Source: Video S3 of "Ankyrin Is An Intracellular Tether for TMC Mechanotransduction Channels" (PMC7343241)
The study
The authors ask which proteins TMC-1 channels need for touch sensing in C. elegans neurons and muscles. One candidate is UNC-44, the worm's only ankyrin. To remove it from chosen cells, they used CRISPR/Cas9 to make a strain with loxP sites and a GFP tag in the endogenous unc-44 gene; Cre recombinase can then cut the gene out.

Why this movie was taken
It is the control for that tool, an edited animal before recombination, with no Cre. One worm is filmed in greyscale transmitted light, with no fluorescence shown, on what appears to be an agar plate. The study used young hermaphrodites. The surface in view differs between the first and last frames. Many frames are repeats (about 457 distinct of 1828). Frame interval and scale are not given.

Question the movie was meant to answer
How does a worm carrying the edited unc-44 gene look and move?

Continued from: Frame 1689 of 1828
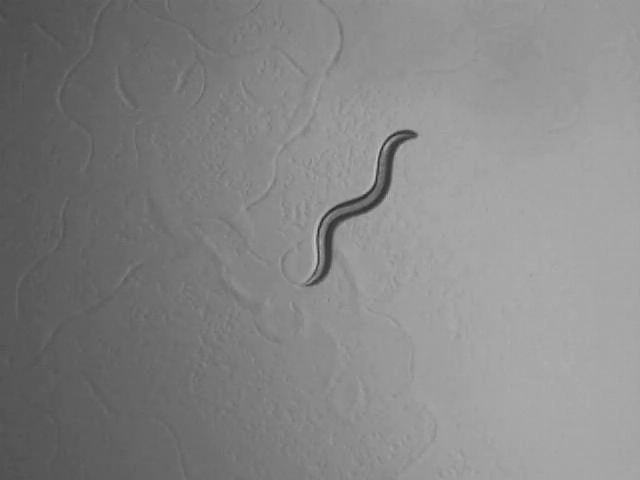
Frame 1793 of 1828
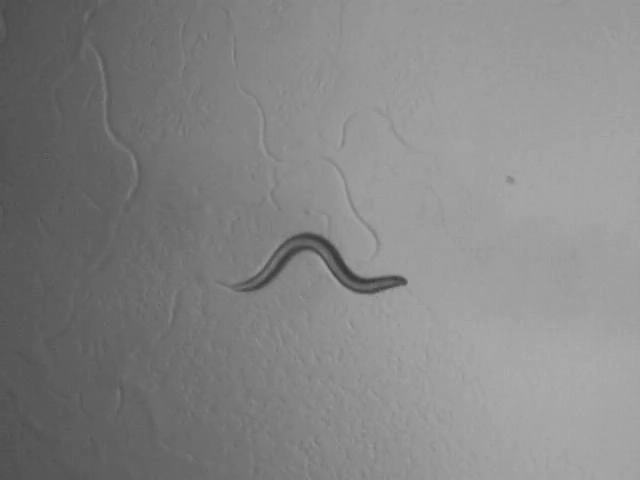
The worm keeps crawling forward after its sharp turn and adds a gradual turn to the opposite side. Over about one and a half head swings, swings away from the inside of the former loop outweigh the returns, so at matching head phases the long axis rotates by at least 30 degrees per undulation. This is the same sense in which it curved before its first reversal, so the animal has probably returned to an earlier steering bias rather than compensating for the loop. A deep bend behind the head stays nearly fixed on the agar and reaches the tail, so the body inherits this curve too. The animal gains over four-fifths of a body length, faster than in most of its early steady cycles, as its newest bends deepen again.

In other studies, SMDD neurons sense neck bending through TRP-1 and TRP-2, and worms lacking both channels circle ventrally (PMC6010301). All three head loops here closed on the same side; if that side is ventral, this curve is dorsal, unlike the circling of those mutants. Such feedback may help limit steering, but a lasting head-muscle bias would explain the curve more simply.

This animal has now crawled forward, reversed, turned sharply and recovered, which argues against gross motor harm from the unc-44 edit. One worm cannot exclude subtle motor or touch defects.

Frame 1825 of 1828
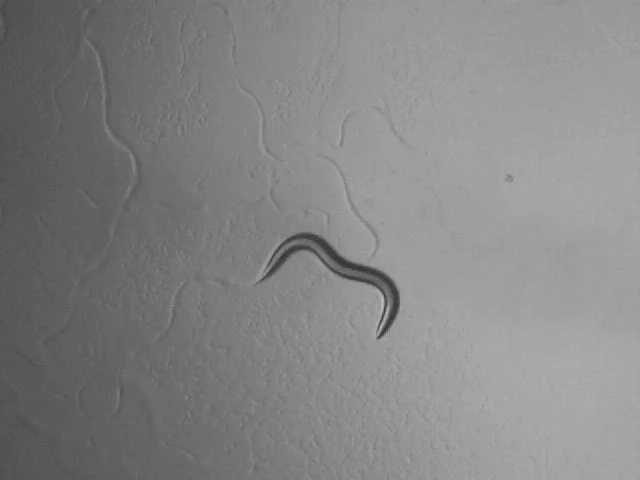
The worm ends the movie still crawling forward, its head making a deep swing that probably continues the recent turn, since the groove behind its tail curves the same way. The head tip points almost square to the neck, then straightens as the deepest curvature passes just behind it. While the head swings, the rest of the body almost pauses, then moves on, so the animal gains only about a seventh of a body length and is slower than just before. Forward drive may have dipped, or the head may be redirecting before the body follows. The return swing is not seen, so the net change of heading cannot be judged.

The mid-body bend stays nearly fixed on the agar and comes to lie nearer the tail. The weaker opposite bend behind the head does not stay fixed: it flattens and shifts sideways. The body therefore does not copy every head bend unchanged, as I had implied; a young neck bend can still be reshaped, probably because muscle on the opposite side is now contracting.

Overall, this animal's varied, coordinated crawling fits the edited unc-44 still supplying working UNC-44. Subtle defects and touch sensing need other tests.

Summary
The worm crawls by passing alternating dorsoventral bends along its body while the cuticle grips the agar. In other studies, B-type motor neurons with AVB drive the forward wave, A-type neurons with AVA the backward one. From frames 1 to 881 the animal crawls forward about five and a half body lengths without a reversal. Its head starts bends that the body inherits nearly fixed on the plate, and uneven head swings steer it gradually toward one side, by about 165 degrees in all. From about frame 650 its rhythm slows, from roughly 75 to 100 frames per cycle. Between 881 and 973 it reverses briefly. By 1101 it has resumed forward crawling and begun a second, longer reversal, with bends now passing headward. Between 1153 and 1285 the head closes into a loop twice, but the turn fails and backing resumes. Another loop completes a sharp turn by 1437. A third reversal, under way by 1513, ends in another sharp turn by 1689. The animal then crawls forward faster than in most early cycles, curving away from the inside of its loop, and slows again at the end (1825). AVB and AVA probably alternated control, but no neuron was imaged.

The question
The movie answers this partly. The worm is slender, without obvious deformity, and moves in a coordinated way: forward waves (frames 1–881), orderly reversals (973–1153 and 1513–1569), sharp turns (1437, 1689) and recovery (1793–1825). Its loops resolve without persistent coiling, unlike the severe incoordination described for unc-44 mutants. The paper's other crawling movie, probably the Cre counterpart, shows a worm that folds repeatedly: it is closed on itself in about 40% of frames, against about 9% here, and makes little progress. That contrast makes it likely that this is the no-Cre control. The edited gene therefore probably still supplies enough working UNC-44 for crawling. The movie has no wild-type comparison, scale, frame interval or visible GFP. One animal cannot exclude mild defects, and touch sensing was not deliberately tested.

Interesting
1. The first loop closed twice, with a slight forward slide, yet opened and backing resumed (1153–1285), whereas the next became a turn (1437). Head bending and the end of reversal may be controlled separately. I am confident of the event, not the mechanism. Calcium imaging of AVA, RIV and SMD could test it, with wild-type worms showing how often turns fail.

2. All three reversals came after 881. The first and third followed field shifts, but about 35 such shifts occurred during forward crawling and only these two preceded a reversal; the second reversal had none. Jolts are therefore a weak explanation, and a change of state, perhaps linked to the slowing before 881, fits at least as well. Comparing still and tapped plates, with and without mec-4, would help separate these.

3. All three head loops closed on the same side, while gradual steering, both before 881 and after the last turn (1689–1793), went the other way. In other studies deep turns are ventrally biased and those that cross the body can carry the animal round to its dorsal side (PMC5030097), so the loops are probably ventral and the gradual curve dorsal. A standing head-muscle bias explains this better than an aftereffect of the turn, since it preceded any turn. Confidence is low from one animal whose ventral side is not identified. Tracking many worms with that side marked, including trp-1 trp-2 double mutants, could test it.

